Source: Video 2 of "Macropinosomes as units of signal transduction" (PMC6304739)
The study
The authors review how macropinosomes (large fluid-filled vacuoles made from cell-surface ruffles) form and mature, and how they relate to growth factor signalling and cell metabolism. Macrophages are one of the main cell types discussed.

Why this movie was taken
It follows fluid-phase dyes in a living macrophage stimulated with M-CSF. Endolysosomes were loaded beforehand with two dyes of different molecular size: Lucifer yellow (LY, small) and Texas Red-labelled dextran (TRDx, larger). Top panel: phase-contrast. Bottom panel: the same phase-contrast view with a colour overlay; blue marks compartments with both LY and TRDx fluorescence, red marks places where LY is raised relative to TRDx. One image set every 20 s; 47 frames. No clock or scale bar is visible in the frames checked; whether M-CSF was added before or during filming is not stated.

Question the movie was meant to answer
Where are the two preloaded dyes over time, and do they behave alike or differently?

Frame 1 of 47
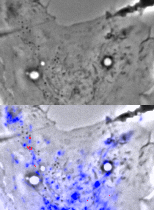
This is the spread margin of a living macrophage, a cell that constantly drinks its surroundings. M-CSF acts through its receptor to drive actin-rich ruffles, some of which close into macropinosomes. In macrophages generally, these vacuoles shrink and mature as they move inward, then merge with endolysosomes, the acidic compartments that digest their contents. Here the endolysosomes were preloaded with small LY and larger TRDx, so any dye reaching an unlabelled macropinosome would report exchange between the two compartments. A brief or narrow fusion pore might pass LY more readily than TRDx, whereas full merging should deliver both.

At the start, most labelled endolysosomes hold both dyes and crowd toward the thicker cell interior, with scattered vesicles and a few elongated ones extending into the thin periphery. Three round, phase-bright vacuoles, two large and one small, are probably macropinosomes already formed. Endolysosomal signal abuts opposite sides of one large vacuole, suggesting docking, but its lumen shows no dye, although its phase brightness could hide weak signal. LY excess is limited to small spots, mostly among peripheral endolysosomes, and vesicle movement between exposures could produce these. Dye transfer into the large vacuoles is therefore not yet evident.

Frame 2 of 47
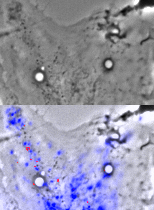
The macrophage has thrown up a burst of ruffling just inside its margin: within one 20 s interval, thick phase-dark ridges curve around phase-bright pockets where the surface was much flatter. M-CSF receptor signalling through PI3K and Rac probably drives this actin assembly. The ridges could be forming macropinocytic cups, but no pocket can yet be called sealed. The dual-labelled endolysosomes beneath them were there beforehand, so their signal is not evidence of delivery into the new pockets.

Deeper in, the small vacuole and its large neighbour have nearly closed the gap between them, bringing them within range of docking or fusion, though they remain separate. The other large vacuole has barely moved and keeps endolysosomes at opposite sides, which strengthens the case for stable docking over chance passage. Tiny LY-excess spots now touch both large vacuoles' rims, but similar specks flicker elsewhere, and neither lumen shows detectable dye.

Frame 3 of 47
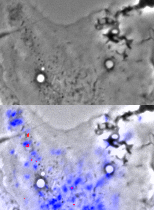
The macrophage keeps building its ruffles, which spread inward as branching, thicker phase-dark folds, probably through continued actin assembly. One oval phase-bright pocket keeps its place and gains a cleaner outline, while small ring-like pockets appear nearer the margin. These may be cups closing, but open folds can look the same, and none visibly contains preloaded dye.

The large vacuole nearest the ruffles keeps a compact dual-labelled endolysosome at its inward rim, now in line with an elongated labelled streak reaching toward the cell interior. This could be a tubular endolysosome, or vesicles queued along a microtubule. The signal on its opposite rim has faded, so the earlier case for stable docking holds only for the inward contact.

The small vacuole and its large neighbour have separated slightly, so their approach did not lead to fusion. The LY-excess specks at both large rims are gone, consistent with flicker or brief contact rather than sustained transfer.

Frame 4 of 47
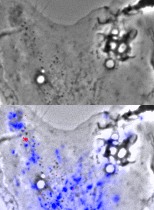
The macrophage is turning its open folds into a cluster of cups and probable new macropinosomes. Within 20 s, branching ruffles have given way to several rounded, phase-bright compartments separated by thick dark walls, packed between the margin and the older large vacuole. Their smooth outlines suggest that folds have met and membrane is sealing around fluid, probably as actin contracts and disassembles around the cups. The curved rim at the cluster's outer side still looks like an open cup. None shows preloaded dye inside, as expected for freshly captured medium.

Dual-labelled signal now traces much of the older vacuole's rim, so endolysosomes probably surround it rather than touch only its inward side; its lumen still shows no clear dye. The streak leading to it has broken into separate spots, favouring queued vesicles over one tubule. A larger LY-excess patch lies among distant peripheral endolysosomes, where movement between exposures remains a likely explanation.

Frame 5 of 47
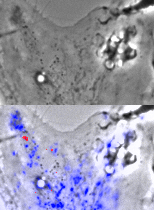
The macrophage is still remodelling its ruffles, and several pockets that looked nearly sealed have not kept their shape. The dark-walled cluster has loosened into irregular bright spaces and curved folds, including a clearly open cup on its outer side. My earlier reading of these as probable new macropinosomes was too confident: some may have reopened or merged, or been folds all along. Toward the margin, a bent ridge has curved into a crescent, probably another cup being shaped by actin.

Endolysosomes stay against the older vacuole beside the ruffles, most strongly at its inward rim, while the rest of its dual-label rim has become patchy. The deeper large vacuole now has more dual-labelled signal curving along its edge. Its small neighbour has moved closer and dimmed, perhaps through shrinkage or a focus change; fusion is not shown.

The LY-excess patch among distant endolysosomes persists nearly in place, making a one-frame motion artefact less likely, but it touches no visible macropinosome. Neither large vacuole's lumen shows clear dye.

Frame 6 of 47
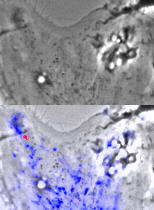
The macrophage is closing some cups while abandoning others. The open cup on the cluster's outer side has become a continuous dark-walled ring around a bright centre, a good candidate for a sealing macropinosome, though a narrow opening above or below the focal plane could be missed. Beside it, irregular spaces have rounded into several smooth bright compartments, probably as membrane seals and surface tension rounds them. By contrast, the crescent near the margin, which I took for a forming cup, has straightened into a jagged ridge, so that fold did not close here.

Endolysosomes are now close to more of the cluster: dual-labelled signal curves beside one bright vacuole and around a small ring on the inward side, and remains at the older vacuole's inward rim. This suggests early contact, but no lumen clearly contains dye. One LY-excess speck in the cluster is no larger than flicker elsewhere. The distant LY-excess patch persists, still away from any visible macropinosome. Signal around the deeper vacuole has thinned, so its contacts appear changeable.

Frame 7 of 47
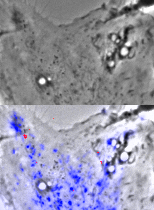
The macrophage's ruffles are subsiding and leaving discrete vacuoles behind. The thick, halo-bordered folds have flattened within 20 s, probably as cortical actin disassembled, and a large, round, phase-bright vacuole now sits in the cluster where a grey compartment and a smaller bright one lay. Those two may have fused, as new macropinosomes often do, though a single one expanding or coming into focus would look similar. The outer ring I called a good candidate for sealing is now a thin-walled oval pressed against this vacuole; it may have lost its actin coat after closing, or be collapsing.

Dual-labelled endolysosomes flank the older vacuole and touch parts of the new one's rim, but neither lumen shows clear dye. LY-excess specks appear along the cluster's inward edge, yet one lies outside the cell, so isolated specks cannot be trusted. The distant patch persists, smaller. The deep small vacuole has swung around its larger neighbour and brightened again, so its earlier dimming was not lasting shrinkage.

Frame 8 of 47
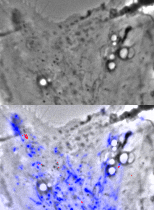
The macrophage's cluster is settling into discrete macropinosomes. Irregular bright spaces are now smooth and round, and only one thick dark fold persists toward the margin, as expected if actin is disassembling and membrane tension is rounding the sealed vacuoles. The thin-walled oval has widened and flattened against its large neighbour, so it is not collapsing as I suggested. The two remain separated by a wall, so they are touching rather than visibly fused. The large vacuole is broader and less phase-bright, perhaps from a change of shape or focus.

Dual-labelled endolysosomes hug the older vacuole's inward side and line the inward flank of the outermost round one, while those deeper in look more elongated, probably drawn along microtubules. One LY-excess spot sits beside a labelled endolysosome between the older and large vacuoles, but in neither lumen. The distant patch persists.

Along the middle of the margin, dark beads and mottling suggest fresh, low ruffling.

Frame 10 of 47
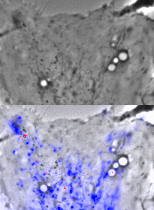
The macrophage has largely finished this round of ruffling and is consolidating its macropinosomes. The last thick fold fades first to thin streaks, and the low mottling near the margin disappears without leaving visible vacuoles, so that ruffling probably relaxed without productive closure. The large vacuole rounds up, and the small one slides into the gap beside it, forming a touching chain of three with the older vacuole. Their walls remain distinct, so this is clustering, not yet fusion. The thin-walled oval shrinks to a faint remnant, reviving the collapse I had ruled out; its neighbour does not obviously enlarge, so merging is unproven.

The older vacuole now shows an LY-excess speck within its outline in two successive frames, while endolysosomes remain against its inward side. This is the first hint that LY may enter ahead of TRDx, but the speck is tiny, shrinks, and resembles flicker elsewhere. The other lumens show no clear dye, and the distant patch persists.

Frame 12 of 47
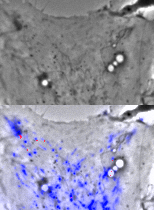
The macrophage's older macropinosome is probably beginning to exchange contents with the endolysosomes pressed against it. LY-excess specks stay within its outline through successive frames, increasing from one to two, while similar specks elsewhere mostly come and go. This strengthens the earlier hint that LY enters ahead of TRDx, as a narrow or brief fusion pore might allow. The specks remain tiny, though, and phase contrast cannot exclude dye in vesicles above or below the vacuole. Dual-labelled signal thickens at its inward side and bridges toward the small neighbour, so docking looks sustained.

Of the three vacuoles in the chain, only the small one clearly shrinks, to about half its area in 40 s; the large one keeps its size, and the older one turns slightly oval and barely changes. Their walls stay distinct and the large vacuole does not gain, so the small one is probably losing water and ions, as macrophage macropinosomes are known to do (PMC9203271). The large vacuole shows no clear dye despite labelled contacts.

Nearer the margin, one faint vacuole disappears without visible growth of its small neighbour, leaving thin, looping dark strands. These may be residual folds, or tubules, since unclosed cups in other macrophages can collapse into tubules (PMC8203412). The distant LY-excess patch swells, then shrinks.

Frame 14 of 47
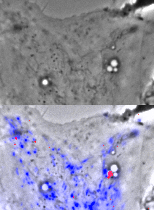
The older macropinosome is now very probably receiving LY from the endolysosomes, ahead of TRDx. The LY excess within its outline grows from two specks to a small cluster and then, within 20 s, to a patch covering much of it, far beyond the flicker elsewhere, while little dual-label signal accompanies it. A dual-labelled endolysosome stays pressed to its inward side, a likely donor. Over the same 40 s the vacuole loses roughly 40% of its volume, most of it as the patch appears, yet remains distinct. Full merging would have added volume and both dyes, so narrow or brief fusion pores that pass the small dye and hold back larger dextran fit better; water loss would concentrate LY but could not by itself favour it over TRDx. The patch slightly overruns the lower rim, so movement between exposures may add to it, but its stepwise growth argues against motion alone.

The small vacuole swings around, turning the chain into a compact triangle, while the large one shrinks and moves inward. Neither shows LY excess despite touching the filling vacuole, so exchange appears specific to each compartment. Around the deeper vacuole, dual-labelled endolysosomes now wrap more of the rim, still without clear transfer.

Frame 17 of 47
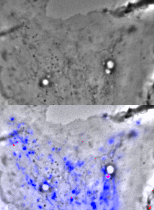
The macrophage's macropinosomes are now following two routes: two fuse with each other, while the third keeps exchanging contents with endolysosomes. The large vacuole and the smallest of the triangle become one oblong body within 20 s, then round up over the next 40 s. With no wall left between them, this is the movie's clearest macropinosome-to-macropinosome fusion, with membrane tension probably restoring a sphere. The fused vacuole shows no convincing dye.

The LY-filled vacuole stays separate although it touches them, and it shrinks. Its LY-excess patch contracts too, but persists, and dual-label signal joins it from the first 20 s and strengthens in each frame. TRDx is therefore probably entering behind LY, through wider pores or repeated fusions, as shrinkage concentrates both dyes; an endolysosome lying over or under it could look similar. Dual-labelled endolysosomes still press alongside and crowd inward of it.

Toward the margin, the tiny vacuole dwindles to a faint bead among looping membranes. The deeper vacuole persists, its contacts rearranged rather than lost, and shows no LY excess.

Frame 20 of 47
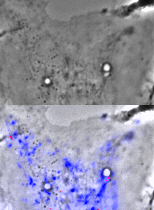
The LY-filled macropinosome is losing its distinct LY excess as it merges further into the endolysosomal system. Over this minute it flattens against the fused vacuole, becomes less phase-bright and ends much smaller. Its LY-excess patch breaks into two specks, then one, with two again at the end, the brighter at its edge. Dual-label signal within its outline keeps rising meanwhile, while the touching fused vacuole stays nearly clear, so TRDx is probably catching up with LY, as expected if pores widen or fusions repeat. LY leaving again could also lower the excess, and signal from endolysosomes pressed around so small a body could add to the dual label.

Endolysosomes beside it become a continuous tapered streak leading inward, possibly a tubular endolysosome joined to the vacuole, or vesicles queued along a microtubule.

The fused vacuole shrinks modestly. Dual-labelled signal now hugs both its flanks, yet its lumen still shows no clear dye, so docking again does not guarantee transfer. The deeper vacuole's contacts rearrange without LY excess. Toward the margin, the looping membranes fade, probably as residual folds are resorbed.

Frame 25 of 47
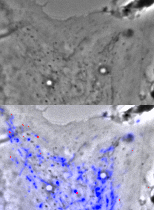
The macrophage has finished processing its LY-filled macropinosome, which dwindles against the fused vacuole and is gone as a phase-bright body within about 40 s. Its last LY-excess speck is lost first, while the body is still faintly visible, and dual-label signal then becomes strong where it lay. The fused vacuole does not enlarge, so the filled one probably lost its remaining fluid and merged into the endolysosomes rather than into its neighbour. This supports LY entering first and TRDx following, though a vacuole leaving the focal plane could look similar.

The fused vacuole shrinks fastest now, losing about two thirds of its volume in 100 s as it moves slightly inward, nearly ringed by dual-labelled endolysosomes, without LY excess or clear luminal dye. Loss of water and ions, known to shrink macrophage macropinosomes (PMC9203271), can therefore proceed without visible dye entry. The inward streak resolves into separate bodies, again favouring queued vesicles over one tubule. Elsewhere, endolysosomes look thinner and more elongated, one reaching the deeper vacuole's rim, though sharper focus may contribute.

LY excess also persists for several frames beside an endolysosome between the two vacuoles. With the lasting distant patch, this suggests that LY may also redistribute between endolysosomes, so excess alone does not mark a macropinosome.

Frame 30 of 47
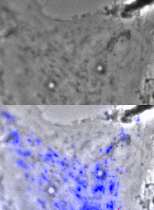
The macrophage is in a quieter phase: its two remaining macropinosomes mature while the endolysosomes around them keep rearranging. The fused vacuole becomes about a fifth narrower, roughly halving its volume, and drifts a little back toward the margin. Dual-labelled endolysosomes still press against it, but no sustained LY excess or clear luminal dye appears, so prolonged contact alone does not produce visible transfer. The deeper vacuole also shrinks, more slowly, and is now about half its starting diameter, likewise without LY excess. Shrinkage is thus common to both and does not depend on visible dye entry.

Endolysosomes away from the vacuoles extend into thin, crossing or bent streaks that change course every 20 s and lengthen before the last frame. This suggests tubular endolysosomes pulled along microtubules, as known in activated macrophages, although queued vesicles could mimic them. Their final blurring and the vacuoles' dimming fit a focus shift.

The distant LY-excess patch breaks up, and the excess between the vacuoles fades, so any redistribution between endolysosomes was transient, or these patches reflected vesicle motion. Toward the margin, the dark strand thickens into an arc with dual-labelled bodies alongside, probably a membrane fold rather than a new macropinosome.

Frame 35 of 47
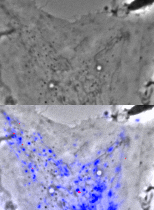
The fused macropinosome makes its first possible exchange with endolysosomes, but it does not last. An LY-excess speck appears at its rim, then 20 s later there is one inside its outline and a larger one at the rim, and both are gone in the next frame. A pore that opened briefly and resealed could do this, but so could flicker, since similar specks come and go elsewhere. Unlike the earlier LY-filled vacuole, this one builds no growing patch. It stays phase-bright and has stopped shrinking measurably, while its dual-labelled ring thins to contacts mainly on its marginward side.

The endolysosomes now resolve into mostly short, separate bodies, so my tubule reading of the long streaks was probably overstated; sharper focus helps, though real shortening is possible. Many phase-dark granules carry no dye and may be lipid droplets or other organelles.

The dark arc thins into paired lines reaching inward, with labelled bodies alongside, supporting a membrane fold. A small ruffle nearby rises and subsides without leaving a vacuole.

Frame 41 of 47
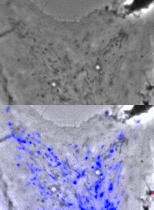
The macrophage's two remaining macropinosomes have settled into slow maturation, without visible exchange. Both stay phase-bright and nearly constant in size over these 2 min, and neither gains a lasting LY excess. The fused vacuole keeps a strong dual-labelled endolysosome at its marginward side, later a string of them along its flank. This again shows that contact alone does not deliver dye, and makes its brief LY specks earlier more likely flicker or an abortive pore. Specks near the deeper vacuole also come and go.

A dual-labelled endolysosome between the vacuoles repeatedly carries LY excess at its rim, on different sides in successive frames and once or twice on two sides together. Slight movement between exposures is the likelier cause, although unequal dye content remains possible.

Endolysosomes and dark granules finally appear elongated along shared paths, probably microtubules, though the image also sharpens abruptly. The paired lines near the margin now resolve into a row of granules beside labelled bodies, so they may be an organelle track rather than the fold I proposed. Part of the margin draws back slightly beside a thin strand that was already there, probably a retraction fibre; no new ruffles form vacuoles.

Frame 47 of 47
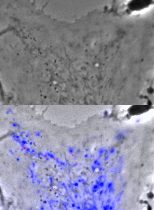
The deeper macropinosome may finally be exchanging dye with endolysosomes. LY-excess specks sit within its outline in two successive frames, vanish in the next, and one returns at the end, as the vacuole dims by about a third. Specks this size fall by chance on any equally small area of the cell only about once in 50 frames, so three in the last four frames are unlikely to be ordinary flicker. Repeated brief pores could pass LY ahead of TRDx, but no growing patch forms as in the earlier LY-filled vacuole, and dual-label signal within it does not clearly rise. The fused vacuole also dims, with LY excess only as passing specks at its rim beside a labelled endolysosome. Neither vacuole narrows measurably; both are near the smallest size the image resolves, and slight defocus may contribute to the dimming.

Dual-labelled endolysosomes gather into a nearly continuous file toward the cell's corner, probably along microtubules, while unlabelled granules remain around the deeper vacuole, supporting a separate organelle population. The endolysosome between the vacuoles now keeps LY excess at the same edge in most frames, which points to unequal dye content or a fixed image offset rather than random movement.

Overall, the clearest evidence for LY preceding TRDx remains the earlier LY-filled vacuole; docking alone does not guarantee transfer.

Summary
The macrophage drinks by raising actin-rich ruffles, sealing some into macropinosomes, then shrinking these and exchanging their contents with endolysosomes. Labelled endolysosomes and three phase-bright vacuoles, probably macropinosomes, were present at the start. Within 20 s the cell raised a burst of ruffling beside one of these older vacuoles. Many folds and cups relaxed, but by about 2–3 min the burst had left smooth, round new vacuoles clustered against the older one. From 2:40, LY excess appeared within the older vacuole, expanding to a patch by 4:20 while endolysosomes pressed against it. Dual-label signal joined it from 4:40 and strengthened as the vacuole shrank; the body was gone by 7:00. Two new neighbours instead fused with each other at about 4:40; the product became about 40% narrower, mostly between 6 and 9 min, without lasting LY excess. The deeper vacuole shrank steadily to less than half its starting diameter. From 8:00 to 15:20 no new ruffles visibly formed vacuoles. The two remaining macropinosomes dimmed late, partly perhaps through defocus, and LY-excess specks recurred in the deeper one, while dual-labelled endolysosomes kept rearranging, probably along microtubules.

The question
The movie answers this partly. Both dyes stayed mostly together in endolysosomes, but they probably behaved differently at one macropinosome. The older vacuole had no clear dye early (frames 1–4), then LY-excess specks (9–13), a patch over much of it with little dual label (14), and dual-label signal rising over a contracting patch (15–20). Its last LY excess was gone at 21, and strong dual label remained where it disappeared (22). This fits small LY entering before larger TRDx through narrow or brief fusion pores. It is essentially one convincing example; late specks in the deeper vacuole (44, 45, 47) are a possible second, without a patch or rising dual label. Specks flickered elsewhere, dye above or below the vacuole cannot be excluded, and the thresholded overlay gives no dye amounts, so its later loss of LY excess could mean TRDx arriving or LY leaving. The pores themselves were not seen.

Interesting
1. Transfer was selective. Neighbours touching the filling vacuole gained no lasting LY excess, despite endolysosome contacts, and two fused with each other rather than with it. They still shrank, so volume loss does not require visible dye entry; in other macrophages it depends on ion channels (PMC9203271). Different Rab5/Rab7 identities could explain the selectivity. The deeper vacuole, also present at the start, did not fill clearly, so age alone is insufficient. The difference is fairly certain, its cause a guess. Imaging tagged Rab5 and Rab7, or blocking Rab7, would test it.

2. LY excess also persisted away from macropinosomes: among distant endolysosomes, and at the rim of an endolysosome between the vacuoles. Endolysosomes might exchange small solutes with each other, or load dyes unequally. Confidence is low, since movement or image offset could mimic it. Simultaneous two-channel imaging and swapped dye colours would help.

3. Large-scale ruffling was local and brief, and many folds left no vacuole. Cup closure may be a separately controlled step: in RAW264 macrophages with light-driven Rac1, only about 30% of cups became phase-bright macropinosomes, and others collapsed into Rab10-positive tubules (PMC8203412). The failure of some folds is fairly clear here; the control, and whether the looping strands left behind were such tubules, is speculative. Imaging actin, PIP3 and Rab10 probes with timed M-CSF addition would test it.

